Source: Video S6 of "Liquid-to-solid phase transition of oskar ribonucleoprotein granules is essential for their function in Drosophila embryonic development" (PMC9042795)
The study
Oskar mRNA is carried in small granules to the posterior pole of the developing oocyte. The authors examine the physical properties of these granules and whether altering them affects oskar localization, translation and embryonic development.

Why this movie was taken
The low-complexity (LC) domain of human FUS, chosen for its known phase-separating behaviour, was tethered to oskar mRNA. Flies carry oskar tagged with 6xMS2 loops and express MCP-EGFP-FUS LC, which binds those loops; per the matching figure, the egg chamber is stage 10b in an oskar RNA-null background. Grayscale is EGFP, reporting tethered oskar granules. Single panel, live imaging of the oocyte posterior; methods give a Zeiss LSM880 Airyscan at 1-2 frames per second. The printed clock, read as min:sec, runs 00:00 to 00:55 over 111 frames (about 0.5 s apart). Scale bar 5 µm. A yellow arrowhead marks a feature to follow; which side is posterior is not labelled.

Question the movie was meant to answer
How do tethered oskar granules at the posterior behave over time, in shape, size, position and when near one another?

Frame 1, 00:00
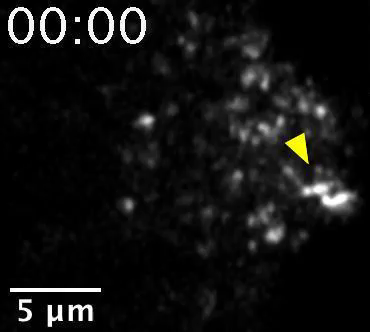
In the Drosophila germline, nurse cells make oskar mRNA and pass it to the oocyte, where kinesin-1 carries it in RNA-protein granules along microtubules to the posterior pole. There it is anchored at the cortex and translated, and Oskar protein builds the germ plasm that specifies germ cells and the abdomen. Here MCP binds the MS2 loops and so tethers EGFP-FUS LC to oskar. FUS LC molecules attract one another weakly and can condense into liquid droplets, so the experiment asks whether this added domain changes how the granules behave. Liquid granules should round up, and merge and relax when they touch; more solid ones should keep irregular shapes and stay distinct on contact.

At this moment the tagged oskar is concentrated along one curved margin of the oocyte, probably the posterior cortex, with only a few granules deeper in the cytoplasm. Most are submicron puncta, but the arrowhead marks much brighter, larger assemblies: an elongated, bent body nearly 2 µm long, beside or touching smaller lobes. That shape is not a relaxed sphere. It could be granules caught mid-fusion, a stiff aggregate, or neighbours too close to resolve, and a single frame cannot separate these.

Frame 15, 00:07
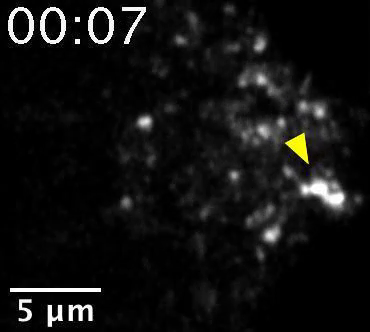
The two bright FUS LC-tethered oskar assemblies by the arrowhead appear to make contact, as expected if their surfaces attract and their contents can flow. At the start a narrow dim gap separated the bent outer body from its inner neighbour. The gap brightens from about 00:02 and by 00:03-00:04 a bridge links the two, still present at 00:07 though thin and not steadily bright. Their combined length falls only from roughly 3 to 2.7 µm. Much of that comes from the outer body's dim tail, which separates by about 00:03 into a faint punctum just beyond it, so the shortening is not all retraction. Most isolated granules deeper in the cytoplasm barely move, so whole-oocyte drift does not explain the change.

This favours early contact over a fixed, stiff aggregate, and FUS LC contacts probably bridge the two surfaces. It does not yet show completed fusion: both lobes and a small inner bead remain distinct, and overlap in depth or glare from saturated neighbours could also fill the gap.

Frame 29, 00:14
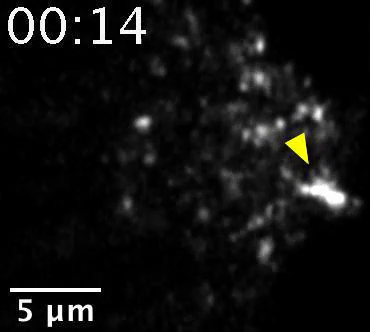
The contact between the two FUS LC-tethered oskar assemblies is unsteady before it holds. From about 00:07.5 the bridge dims again, at moments (near 00:09-00:10 and 00:12) almost to its starting level, and only from about 00:13 is it continuously as bright as the lobes, leaving a smoother wedge that tapers toward the oocyte interior by 00:14. Length stays near 2.5-2.7 µm. The saturated core grows by about half while the outline widens little, so more signal is packed into, or brought into focus in, the same footprint. Material probably flows into the neck, but the flicker could equally be a bridge that forms and thins, or lobes tilting through the focal plane. The body does not round up, so high viscosity, partial gelling or cortical attachment may resist relaxation.

Contact does not seem inevitable for neighbours: two cortical puncta 0.9-1 µm apart stay distinct throughout. A bright granule in a cluster more than 3 µm from the assembly shifts roughly 0.75 µm and dims, and a smaller one deeper inside fades to a haze; both probably leave the focal plane, though dispersal of the latter is possible. The brightest interior granule hardly moves, which argues against bulk streaming here.

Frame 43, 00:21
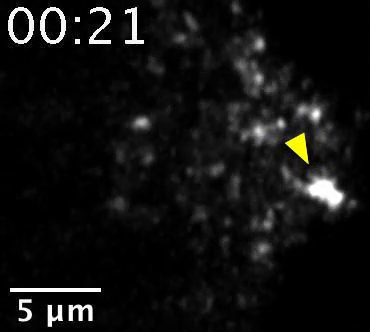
The joined FUS LC-tethered oskar assembly now compacts. Its thin inner taper thickens by about 00:17, then mostly draws back after 00:18. The body goes from roughly 2.5 µm to just over 2 µm long and becomes visibly broader. Shortening with thickening is what a viscous condensate would do as surface tension pulls material from a narrow tip into the bulk, though tilting or the tip leaving focus could contribute. Its saturated core also keeps growing, by about a third, until roughly 00:18, while the rest of the oocyte does not brighten. That fits material gathering into a thicker body, but the same body rising into focus would look similar. It still keeps two blunt lobes, so relaxation is slow or partly held back, perhaps by internal stiffness or cortical attachment.

Other granules behave differently. The cortical pair stays separate, now a little over 0.8 µm apart, and the brightest interior granule holds its place. In another cortical cluster, about 8 µm away, a punctum brightens around 00:17-00:18 and then fades into a hazy strand, probably by passing through the focal plane; this is not clear evidence of fusion or splitting.

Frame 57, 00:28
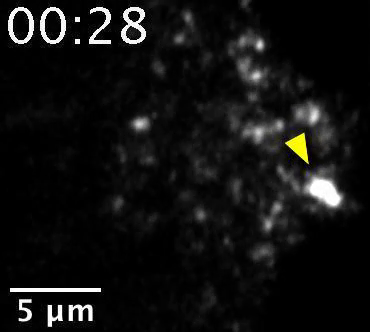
The joined FUS LC-tethered oskar assembly keeps smoothing its outline while its length barely changes, staying near 2 µm. The remaining inner point blunts and the edge irregularities fill in by about 00:27, leaving a broad inner lobe that runs into a narrower outer one. Surface tension would be expected to erase small, sharply curved features before it rounds the whole body, so this fits a viscous condensate relaxing slowly. The lasting pear shape still allows partial gelling or a hold at the cortex, and saturation hides any internal boundary.

The nearby cortical pair draws closer, its centres going from a little over 0.8 to about 0.75 µm apart by 00:24, and after about 00:25 blurs into a broader patch with one bright spot. That could be the start of contact, but defocus or overlap in depth is as likely, so I would not call it fusion yet. The brightest interior granule stays put, while a dimmer one between it and the cortex fades to haze by 00:24, probably by leaving focus.

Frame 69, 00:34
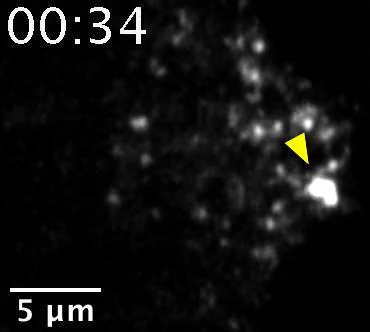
The joined FUS LC-tethered oskar assembly is still deforming but is not becoming a sphere. Between about 00:30 and 00:33 its side facing the cortical patch fills out into a broad shoulder, while the outer lobe swings slightly inward. The pear becomes a blunt, bent wedge just under 2 µm long, with a shallow notch on the opposite side. Surface tension alone should erase that notch, so a cortical or cytoskeletal hold, or uneven internal stiffness, probably shapes the body too.

A small punctum appears beside the new shoulder around 00:31 and stays distinct. Others nearby sharpen at about the same time, so a slight focus shift is likely, and with it some apparent reshaping; I would not call the punctum a bud. The blurred cortical patch resolves into one compact spot beside haze, which still does not demonstrate fusion. A faint strand leading inward from the assembly breaks into separate spots by 00:33-00:34, perhaps a row of dim granules coming into focus.

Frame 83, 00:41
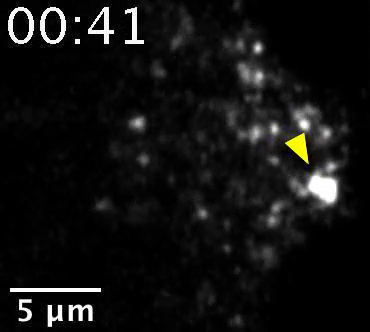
The joined FUS LC-tethered oskar assembly makes part of the notch left at 00:34 shallower, so the hold or stiffness I proposed then probably slows relaxation rather than fixing the shape. The notch stays near 0.17 µm deep until about 00:37 and is nearer 0.1 µm by 00:41, when the bent wedge has become a blunter, more compact block, still just under 2 µm long. Slow flow into the concave edge under surface tension would do this, as in a viscous condensate, but the corners persist, the change is small beside the microscope's resolution, and tilt or saturation could account for part of it.

Neighbouring granules still do not join it. The punctum beside its shoulder dims but stays separate, and haze strengthens against its inner side without clear incorporation. In a cortical cluster farther away, a spot with an elongated hazy neighbour resolves into two touching or overlapping spots; sharper focus explains this as well as splitting.

One deep granule drifts roughly 0.6 µm away from the cortex, mostly after 00:38, while the brightest interior granule stays put. That suggests local cytoplasmic or motor-driven movement rather than bulk streaming.

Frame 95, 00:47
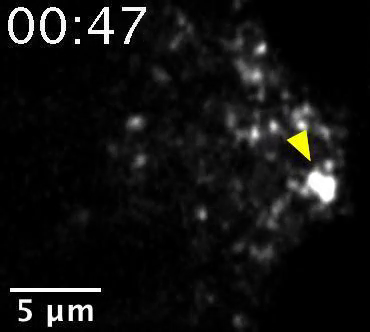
The joined FUS LC-tethered oskar assembly does not continue toward a sphere. From about 00:44 its shoulder, beside the neighbouring cortical punctum, indents slightly, so the compact block of 00:41 looks faintly two-lobed by 00:47, with its length unchanged at just under 2 µm. Surface tension alone should not deepen a concavity, but this dent is only about 0.1 µm deep, some 0.05 µm deeper than before, so it is weak evidence that relaxation reverses. Rotation of an uneven body, a focus change or altered glare beside the punctum could produce it, as could cortical or cytoskeletal pulling.

The shoulder punctum remains distinct, and the haze on the inner side resolves into small spots touching or overlapping the assembly without clear incorporation.

The deep granule that had begun drifting moves another 1.2 µm or so away from the cortex, mostly after 00:43, at roughly 0.3 µm/s, fading as it probably leaves focus. Motor transport or local flow could drive this, while the brightest interior granule shifts only slightly, which still argues against uniform streaming.

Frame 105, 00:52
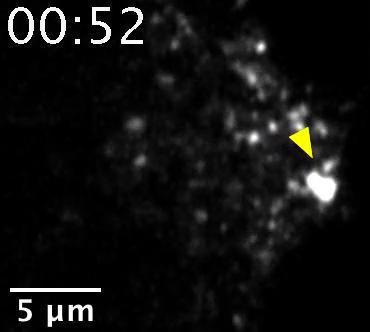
The joined FUS LC-tethered oskar assembly nearly holds its shape. It stays faintly two-lobed and just under 2 µm long, and the indentation beside its shoulder, about 0.1 µm deep, becomes at most slightly shallower by 00:52. The deep notch between the original lobes took some 13 s to fill, so several seconds of persistence here does not by itself show that flow has stopped. Still, overall length has not changed measurably since about 00:34, so the condensate seems able to deform but not to relax freely, probably because it is very viscous, partly gelled or held at the cortex; saturation still limits what its outline can show.

The shoulder punctum stretches along its side facing the cortex after about 00:50 but remains distinct, as does the spot on the inner side. A second granule coming alongside would look the same as stretching, so nearness still does not lead to visible merging.

In the interior, one small granule changes from elongated to compact, probably by tumbling, or as an unresolved pair turns. The drifting granule slows to roughly 0.1 µm/s and fades further, while the brightest interior granule stays put but blurs, suggesting a focus shift.

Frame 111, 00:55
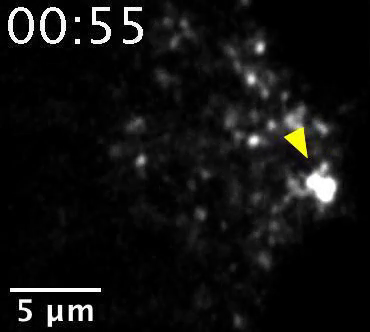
The joined FUS LC-tethered oskar assembly ends the movie faintly two-lobed and about 2 µm long. Its indentation persists, and the inner lobe narrows slightly on the side away from the shoulder punctum, so a waist about 0.1 µm deep on each side remains. Roughly 40 s after the lobes became lastingly continuous it has not become a sphere, which supports limited fluidity: it apparently can fuse and deform, but high viscosity, partial gelling or cortical attachment probably slows or opposes relaxation.

The shoulder punctum draws about 0.2 µm toward the indentation after about 00:52 and dims slightly, and the dim gap between them fills from about 00:53. This is the punctum's closest approach to the assembly and could be early contact, but it is still recognisable and glare from the saturated body could bridge the gap.

On the inner side, the adjoining spot softens while the strand leading inward looks more continuous from about 00:53, probably dim granules overlapping as focus shifts. The drifting deep granule is no longer detectable, probably out of focus, while most other granules hold position.

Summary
Nurse cells supply oskar mRNA to the oocyte, where kinesin-1 carries it in granules to the posterior for anchoring and translation. Here MCP tethers EGFP-FUS LC, a weakly self-attracting domain, to oskar. Granules crowd one curved margin, probably the posterior cortex.

At 00:00 two unusually bright assemblies there lie across a narrow gap. A bridge forms by 00:03-00:04, thins repeatedly between about 00:07 and 00:12, and is lasting only from about 00:13. The joined body's inner taper retracts around 00:18, and it compacts from about 2.5 to 2 µm long while its bright core doubles in area between 00:07 and 00:21. It becomes a bent wedge by 00:34 and a blunter block by 00:41, then changes little, ending faintly two-lobed at 00:55.

Joining over about 13 s followed by incomplete relaxation suggests a condensate that flows but is very viscous, partly gelled or held by its surroundings. Most other granules stay small. Several shift inward by roughly 0.5 µm over the movie while others do not move, so local cytoplasmic movement probably adds to any sample drift.

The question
The movie answers this partly. FUS LC-tethered assemblies can apparently join and change shape: the gap present at 00:00 is lastingly filled by 00:14, and the body is more compact at 00:34. This is liquid-like behaviour, but the body never becomes a sphere. Size increase by joining is shown for one pair only. A second, cortical pair closes from about 1 to 0.75 µm by 00:24 and then blurs into one patch, and the shoulder punctum closes on the assembly after 00:52; both are unresolved. In another movie of this study, a pair of EGFP-tagged oskar granules without FUS LC kept a clear gap about 0.7 µm apart for 2 min, a helpful but unmatched comparison. Saturation and apparently one focal plane prevent firm conclusions about fusion, material state or FUS LC's effect.

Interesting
1. The bridge between the two assemblies forms, thins and re-forms over about 10 s before it holds. Contact may be reversible at first, or the lobes may rock through the focal plane. The later dent near 00:47 is only about 0.1 µm deep and weaker evidence of active deformation. Confidence is high that the bridge signal fluctuates, low about why. Fast, unsaturated z-stacks, with actin and microtubules labelled, would test it.

2. Proximity does not reliably lead to visible merging: one bright pair joins, while the shoulder punctum stays recognisable for over 20 s and the second cortical pair ends as an unresolved patch. In normal oocytes, oskar particles stay distinct through stage 10 and agglomerate without losing their identity in later stages (PMC10484445), so crowding alone could also build a large bright body. Confidence is moderate. Two-colour 3D tracking, FRAP and varied FUS LC levels could separate these.

3. One deep granule moves about 3 µm in total, away from the cortex, some 2.3 µm of it after 00:34 and at up to about 0.3 µm/s, then is lost by 00:55. That exceeds the slow cytoplasmic flow (up to 0.1 µm/s) and is near the roughly 0.45 µm/s average of directed oskar particles, over 40% of which head anteriorly (PMC2585615), but streaming that begins around this stage could also carry it. Confidence is high that it moves, low about the cause. Tracking it with labelled microtubules and inert tracer particles, with and without kinesin or dynein inhibition, would help.

